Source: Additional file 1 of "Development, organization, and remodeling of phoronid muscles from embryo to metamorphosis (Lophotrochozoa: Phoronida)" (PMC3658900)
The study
The authors follow the muscles of the marine worm Phoronopsis harmeri from embryo through the swimming larva (actinotrocha) to the juvenile, using phalloidin staining with confocal microscopy, electron microscopy and observation of live animals. The larva has a preoral lobe (hood) over the mouth, a collar with tentacles, a trunk containing the metasomal sack, and a ciliated ring, the telotroch, at the posterior end.

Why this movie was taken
It records metamorphosis in a live, whole larva, so that movements can be related to the muscles described in fixed animals. Competent larvae were netted from plankton in Vostok Bay, Sea of Japan, and reared at 13 to 14 °C until metamorphosis. It is a single colour view on a dark background, with no stain or fluorescent marker mentioned; colours are probably the animal's own under the lighting. The paper calls it a time-lapse; frame interval, total duration and scale are not given. Live larvae were photographed with a digital camera on a binocular microscope; this movie's own set-up is not stated.

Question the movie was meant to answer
How do the shape and the parts of the larval body change during metamorphosis, and when?

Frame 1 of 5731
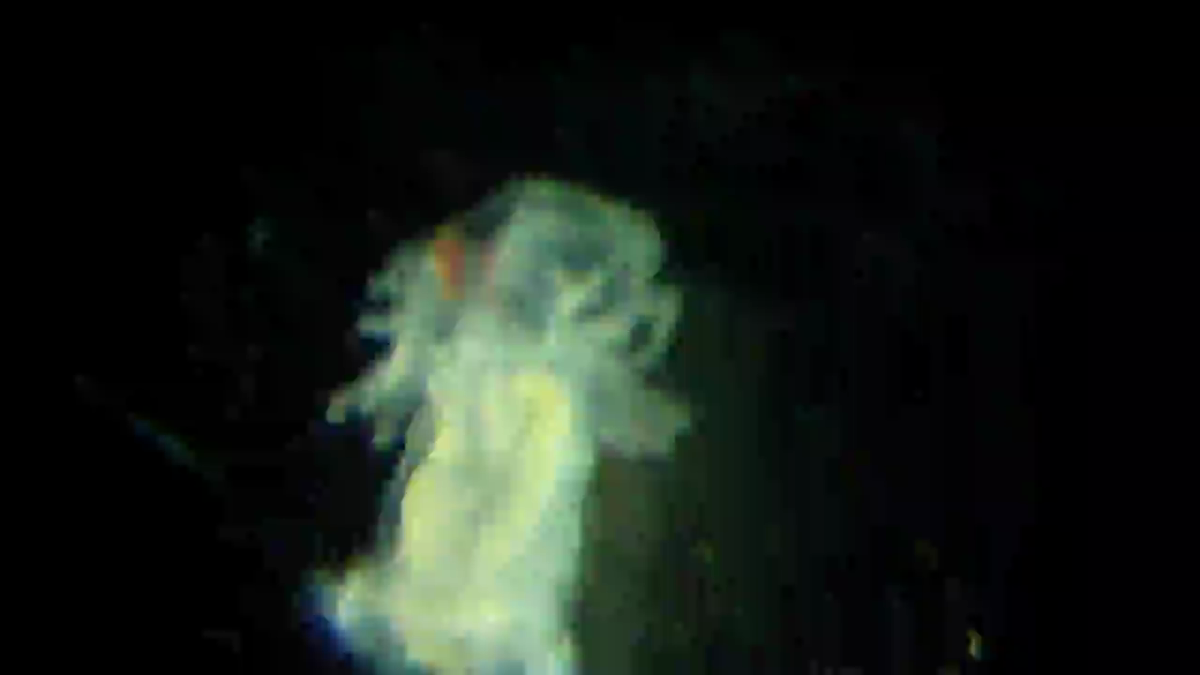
This is an actinotrocha, a swimming larva that already carries much of its future adult body folded inside it. The hood covers the mouth, ciliated tentacles on the collar collect food, and the telotroch's beating cilia drive swimming. Inside the trunk lies the metasomal sack, an inpocketing of the ventral body wall with its own muscles. In phoronids generally, metamorphosis turns this sack inside out within minutes: muscle contraction probably pressurises the body cavity fluid, and the emerging sack draws the gut into a U, bringing mouth and anus close together. The sack becomes the worm's trunk, while the hood and telotroch are lost or resorbed. The movie asks when each part changes and whether those movements fit the muscles mapped in fixed larvae.

At this moment the animal still has its larval plan. The hood is broad and domed, the tentacles splay from the collar on both sides, and the trunk is a straight column flaring posteriorly where the telotroch should be, partly out of view. No everted sack is visible along the trunk. Its dense contents are probably gut and packed sack, not separable here. The strongly pigmented patches near the hood base are probably blood-cell masses rich in haemoglobin. One frame cannot show whether muscles are already contracting.

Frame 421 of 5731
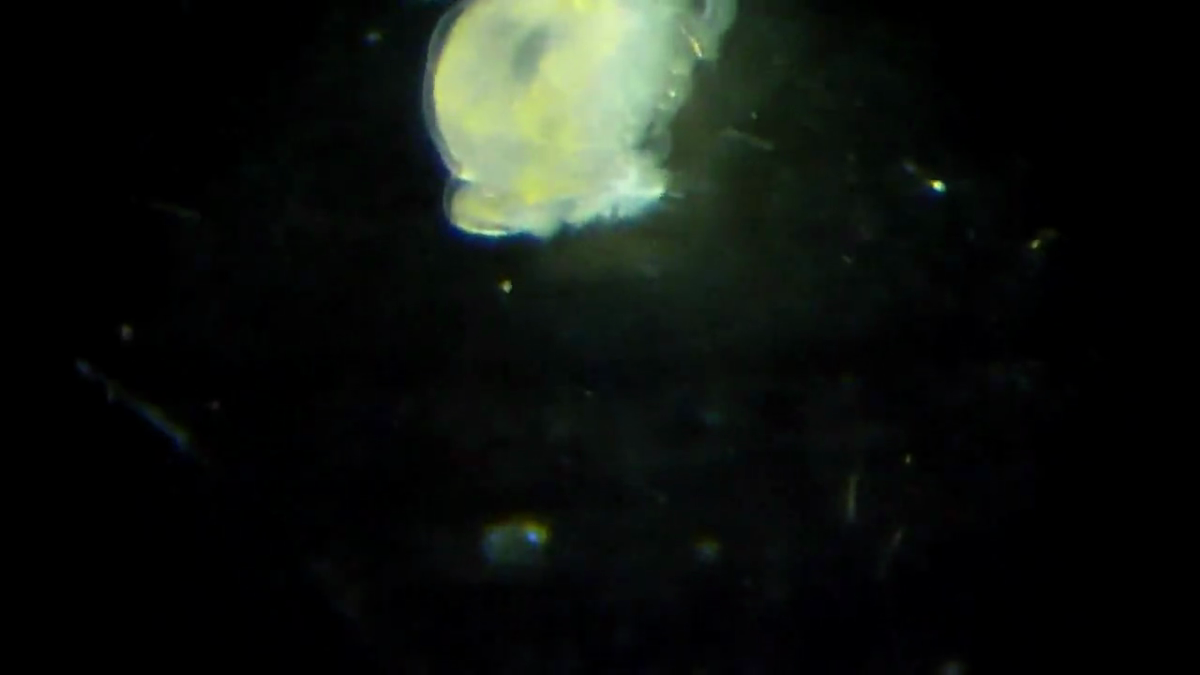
The larva's trunk seems to be contracting along its length while it still swims, probably the preparation for everting the sack. The trunk starts as a column, becomes a barrel and is nearly spherical by the later views, with the collar and telotroch drawn closer together. Longitudinal trunk muscles could do this. Because the enclosed body-cavity fluid cannot be compressed, shortening would widen the trunk and could raise the pressure that later drives the sack out; in this species a strong contraction of the larval muscles is known to precede eversion (PMC4618516). The animal also turns repeatedly, so foreshortening accounts for some of the rounding.

The telotroch, now clearly seen, keeps its dense ciliary fringe, consistent with continued swimming. Before the front end leaves view, the hood and tentacles are still intact, so their loss has not begun. No everted sack shows. The dark spot in the rounded trunk could be a gut lumen or a gap between folded organs; its identity is unclear. The pigment near the hood looks like one compact mass in most views, probably because the animal lies side-on: competent larvae of this species carry a pair of large red blood masses dorsolaterally (PMC3924620), and one would hide the other.

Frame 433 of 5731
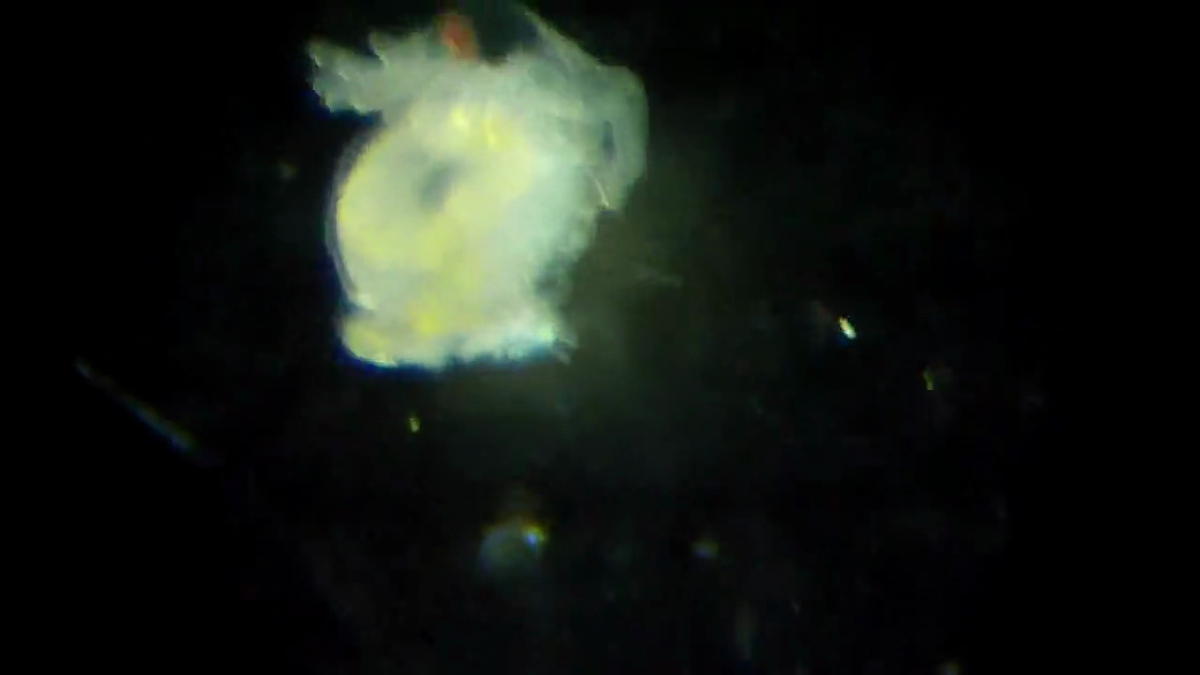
The larva holds its shortened, barrel-shaped trunk through this brief interval, with no further stage of metamorphosis visible. The trunk keeps nearly the same width and the telotroch stays close beneath it, so the longitudinal muscles, if they caused the shortening, have neither relaxed nor visibly contracted further. Nearby particles shift with the animal by about the same amount, so its displacement probably comes from the dish or water moving and is not evidence of swimming.

The front end is back in view. Tentacles still project from the collar, and the compact pigmented mass, probably blood cells, lies at its base; the hood is only partly visible. A translucent flap beside the trunk may be folded tentacles or a hood edge, and nothing identifies it as the everting sack. A thin clear rim separates the trunk's outer edge from its dense contents, probably body wall and fluid around gut and packed sack. The telotroch's ciliary fringe persists.

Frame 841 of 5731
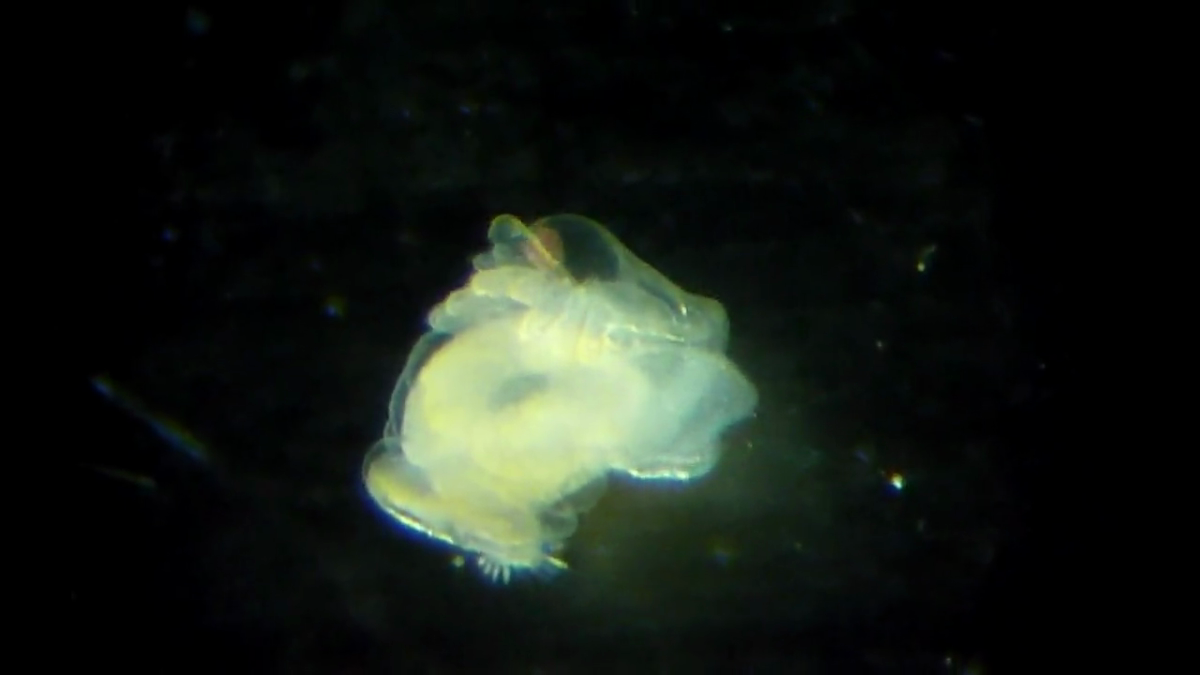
The larva is probably beginning to evert its metasomal sack. Through the first third of the interval the trunk changes little, then a pale lobe swells from its side between tentacles and telotroch, growing most rapidly in the second half and finally changing shape more than size. Contracting trunk muscles probably squeeze body-cavity fluid against the sack, while the sack's own muscles may help extend it. Local bulging of the body wall remains possible, because no inside-out fold is resolved.

The trunk bends as the lobe grows, leaving a notch beside the telotroch. Its dense contents lean toward the lobe while the opposite wall wrinkles, consistent with tissue and fluid shifting across. The gut has not clearly entered the lobe, so no U-bend is established.

The hood, tentacles and telotroch persist. The flap noted earlier was probably the drooping hood margin, since it is continuous with the hood; it now lies higher, perhaps pushed by the lobe or lifted by hood muscles.

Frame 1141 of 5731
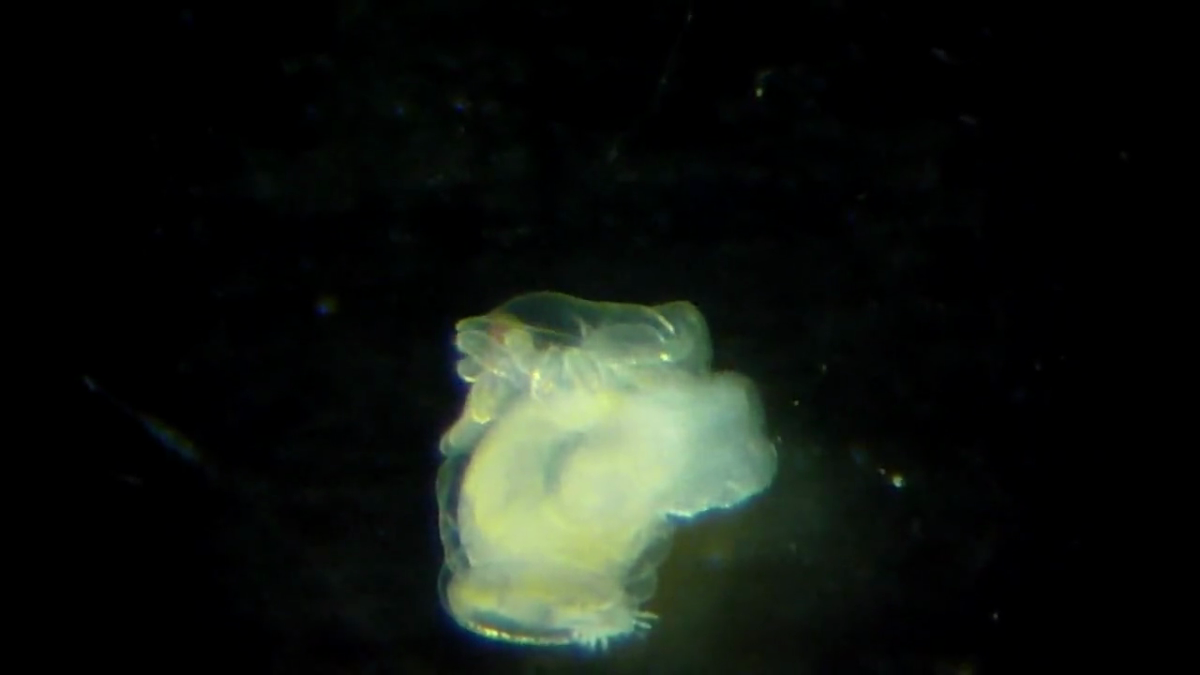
The larva keeps its side lobe out but extends it little further, so eversion, if this is the metasomal sack, has slowed or is proceeding in pulses. The lobe becomes blunter and fuller by mid-interval, broadens and draws closer to the trunk, then regains a narrower, frilled tip. Fluid pressure and the lobe's own muscles probably work against each other here, although a change in viewing angle contributes. Its position under the free hood margin, probably the ventral side, strengthens the sack interpretation.

Inside the trunk, the dark spot becomes a curved cleft with dense tissue arching around it, while the lobe's base turns more opaque. The gut may be starting to bend and move toward the lobe, but its wall cannot be traced, so a U-bend remains unproven.

The hood flattens and partly domes again, suggesting muscular flexing rather than loss. Tentacles and telotroch persist; hood and telotroch tilt together, so the whole animal has rolled.

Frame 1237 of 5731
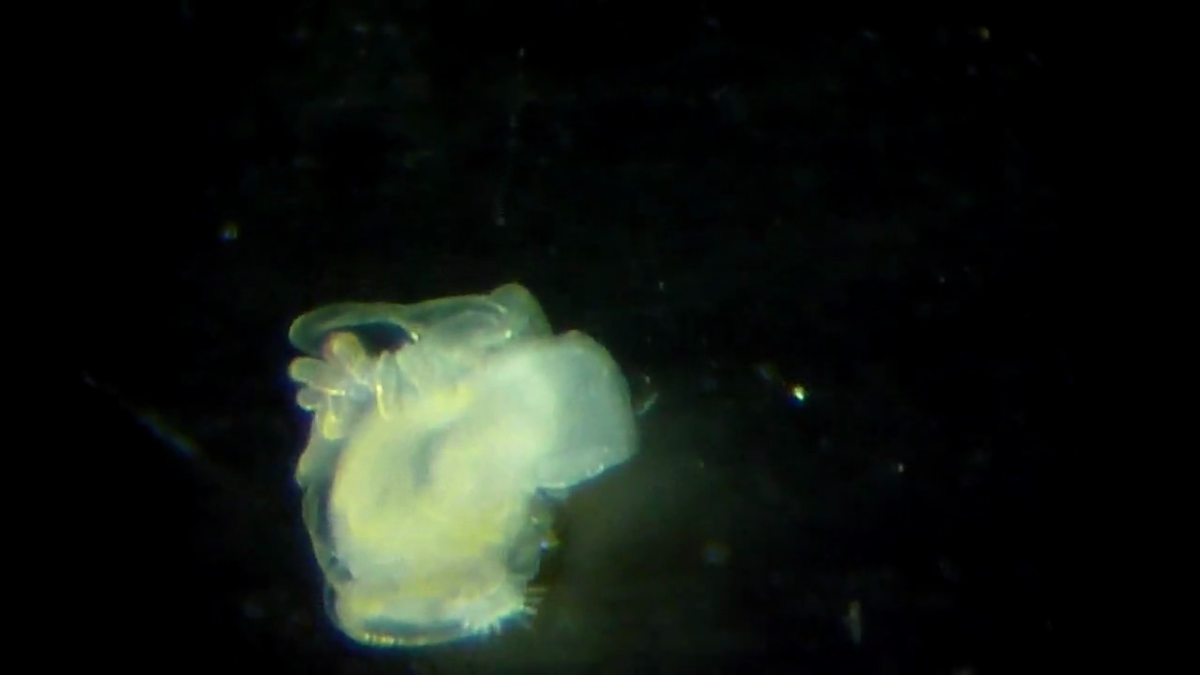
The everting lobe, probably the metasomal sack, inflates and smooths without reaching farther out. Its ragged, frilled end first becomes blunt and square, then rounds into a taut dome late in the interval, while its reach from the trunk stays about the same. Fluid pressed in by the contracted trunk is probably unfolding the lobe's wall, although its own muscles may be reshaping the tip.

The lobe now shows a translucent cap, probably thin wall over fluid, beyond a denser base. The trunk's opaque contents arch toward that base around the persistent cleft. They could be gut drawn along behind the fluid, or sack that has not yet turned inside out, since the sack is white and fills much of the trunk in competent larvae of this species (PMC4618516, PMC3924620). No gut loop enters the cap.

The hood's edge opposite the lobe lifts off the tentacles and opens a gap, probably through hood muscles; tentacles and telotroch persist. A free hood margin therefore shows on that side too and cannot by itself mark the lobe's side as ventral. The visible red mass gives a better cue: blood masses lie dorsolaterally in this species (PMC3924620), and it sits on the far side of the body from the lobe, which fits a ventral sack.

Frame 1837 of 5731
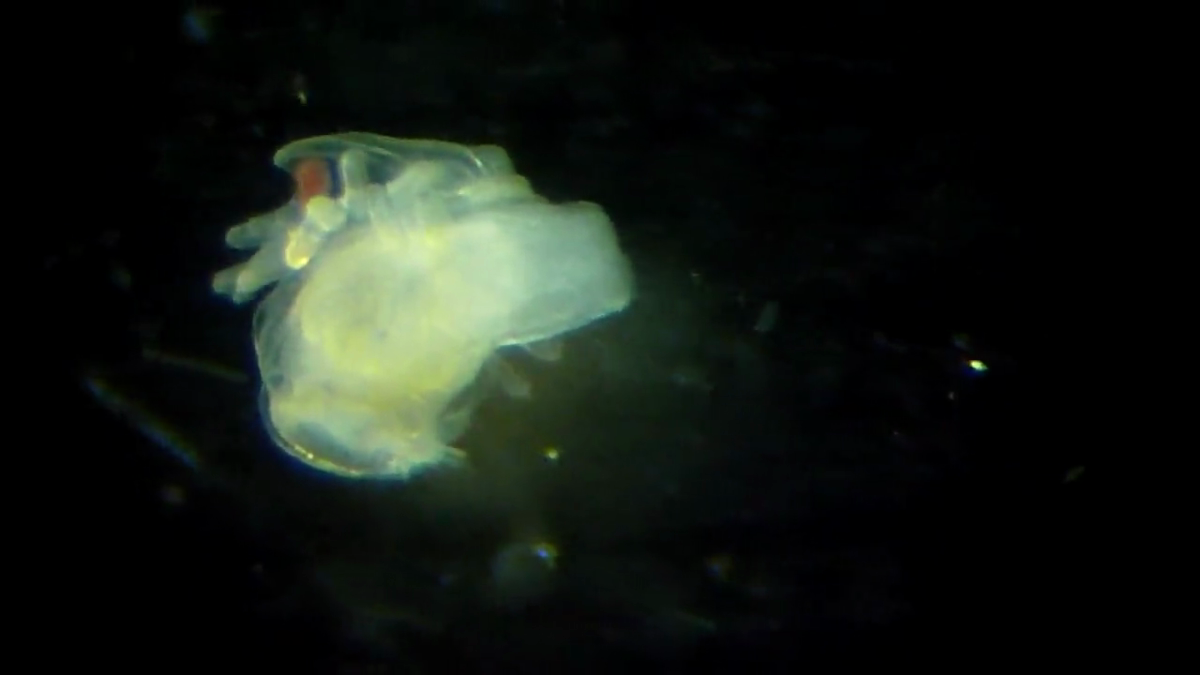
The larva's everting lobe, probably the metasomal sack, lengthens and shortens in turn rather than advancing steadily. It tapers outward early, becomes blunt, draws into a broad dome for much of the second half, then pushes out again as a narrower, square-ended cylinder. It finishes somewhat longer than it began, but similar swings mean this gain may not last. Probably circular muscles in its wall squeeze it longer against trapped fluid and longitudinal muscles pull it back; rolling of the animal adds some apparent change.

The curved cleft in the trunk fades almost completely while pale, dense tissue continues into the lobe's base. Organs may be shifting and closing the space, or simply covering it, and no gut loop can be traced.

Front tentacles spread, exposing the compact pigmented mass under the hood. If this is blood cells, they remain gathered there, with no pigment visibly entering the lobe. The hood, tentacles and telotroch all persist, so larval organ loss still lags behind eversion.

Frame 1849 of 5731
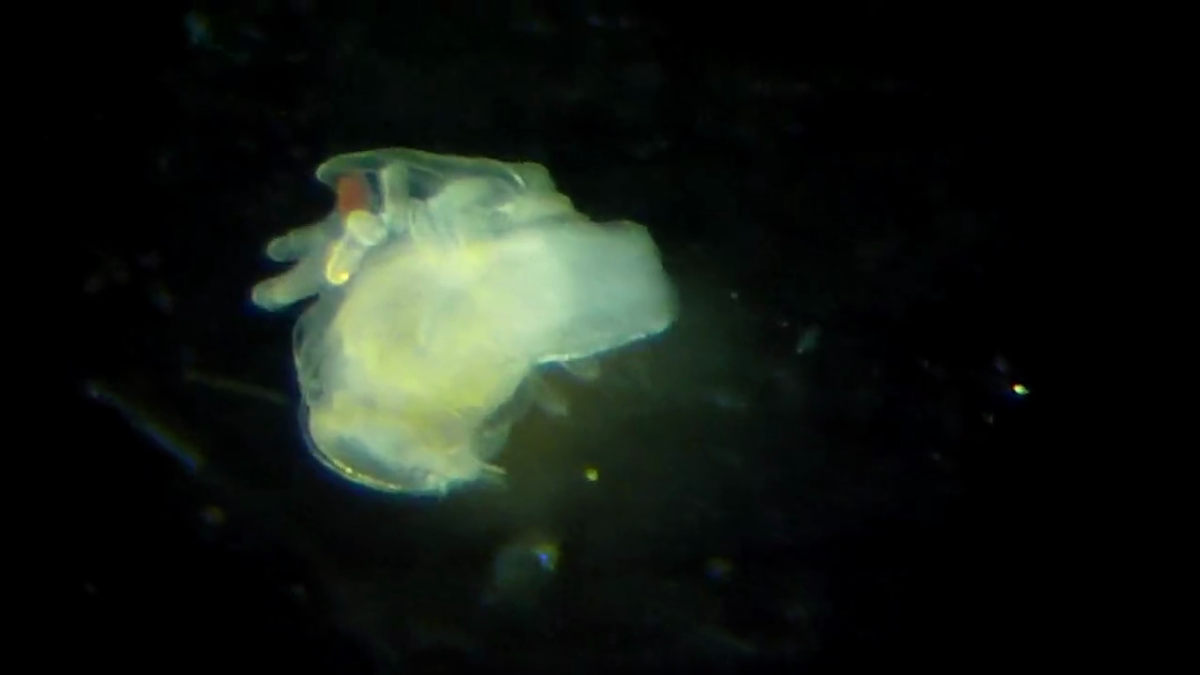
The larva holds the extended lobe, probably the everted part of the metasomal sack, without visibly lengthening or withdrawing it over this brief interval. The lobe keeps its square end, and its dense base meets the translucent outer part at about the same place, so fluid pressure and wall muscle tension are probably close to balanced for the moment. This pause is too short to show whether the recent gain in length will last.

The whole animal drifts by almost the same amount as nearby suspended particles, while other specks stay put. Water movement therefore probably carries it, and its displacement is not evidence of ciliary swimming or muscular effort. Faint shading shifts inside the trunk, but too slightly to show the gut moving. The hood, spread tentacles, compact pigmented mass and telotroch keep their arrangement, with no sign yet of larval organ loss.

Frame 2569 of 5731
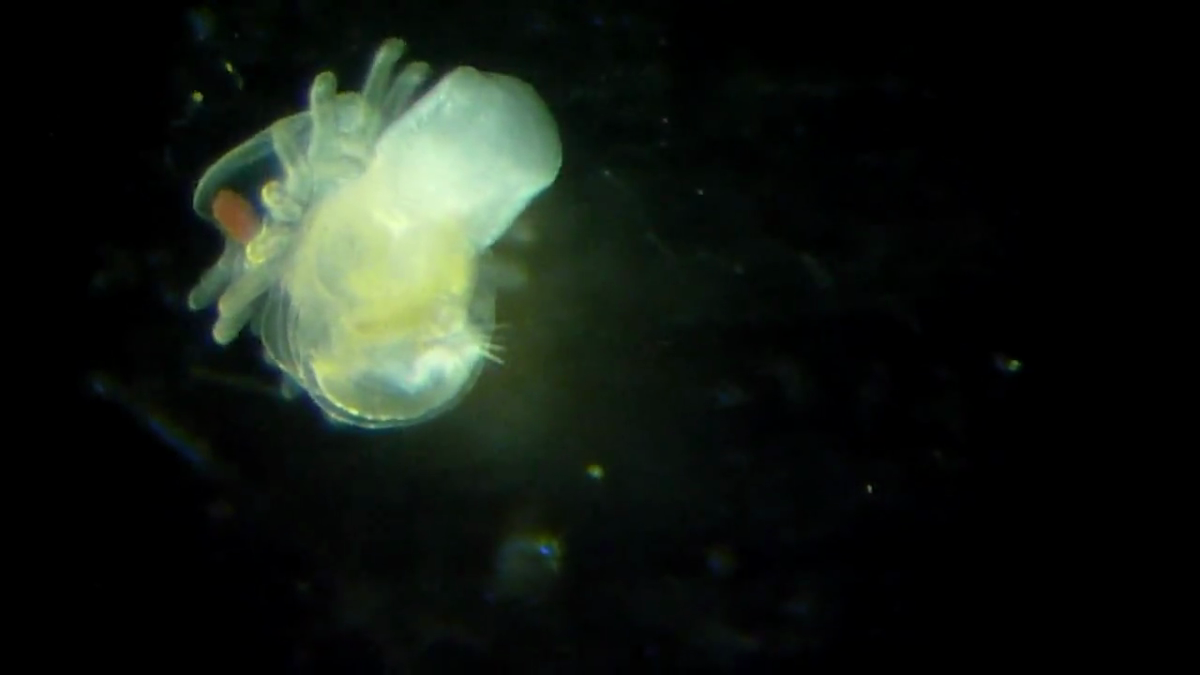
The larva thickens the base of the everted lobe, probably the metasomal sack, without lengthening it for good. The lobe first shortens and turns blunt, and as it does so the translucent cap shrinks to about half its length; the lobe then partly extends again and ends as a rounded dome with a shorter cap still present. The dense, whitish material behind the cap may be organs following the fluid outward. It may equally be sack that has not yet turned inside out, since the sack itself is white in this species (PMC4618516), or wall thickened by contraction.

A clearer space opens inside the telotroch end, and loose folds persist along the opposite trunk wall. Both fit contents leaving the larval trunk. The bright, bluish-white patch in that space joins the ciliary tufts at the rim, so it is probably telotroch cilia folded inward and seen through or into the ring. The yellowish mass, probably stomach, mostly stays behind, so a gut U-bend is still unproven.

The whole animal rotates, but the notch between lobe and telotroch also becomes shallower, so lobe and trunk are coming closer to one line. The hood tilts away from the lobe, leaving tentacles there uncovered and spread, perhaps through hood muscles or the roll. The compact pigmented mass persists.

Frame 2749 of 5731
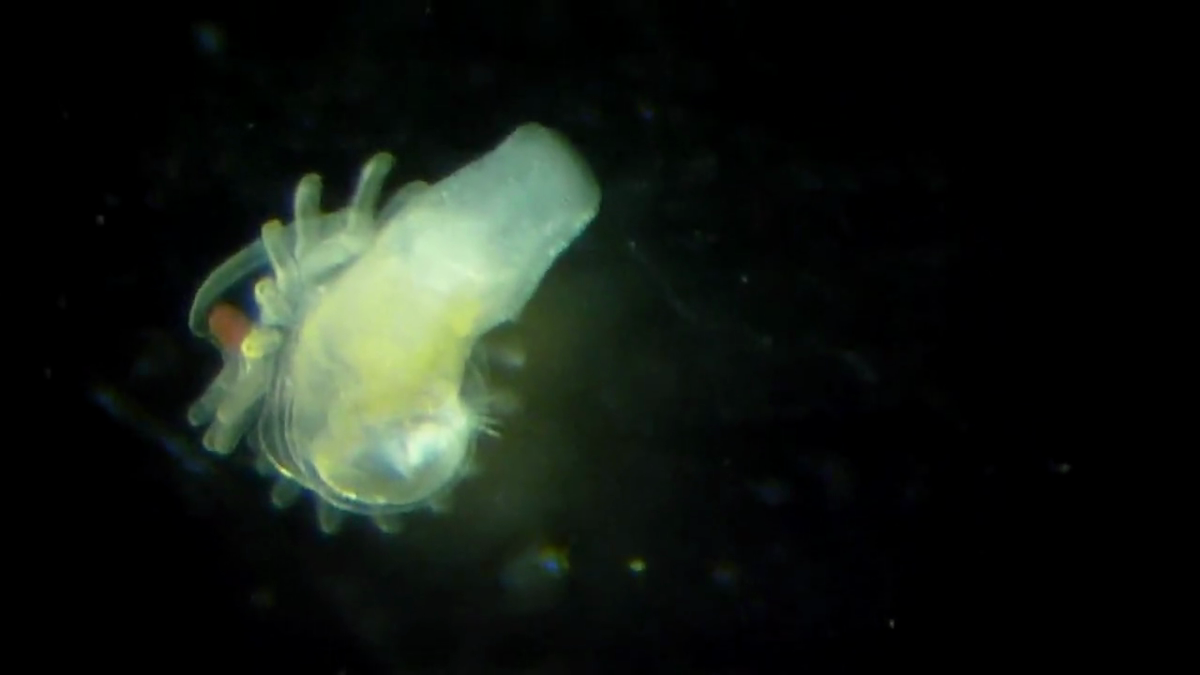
The larva is driving its everted lobe, probably the metasomal sack, into a longer, narrower trunk-like cylinder. The broad dome narrows first and then keeps lengthening, ending about 40% longer along its notch side and about a fifth thinner. Lengthening coupled with thinning fits circular muscles squeezing trapped fluid, perhaps with more sack wall everting at the tip.

The translucent outer part of the lobe nearly doubles in length as it stretches, while dense whitish material stays toward the base. New length is therefore mostly thin wall over fluid, and the dense material, whether gut or sack still to be turned out, lags behind. Next to it a strand of the yellowish mass, probably stomach, lies up against the lobe's base, consistent with gut being drawn that way, but no U-bend is traceable.

Tentacle tips emerge from behind the telotroch end, probably through tentacle spreading or a tilt, since the trunk does not clearly shorten. The hood, pigmented mass and telotroch's cilia persist.

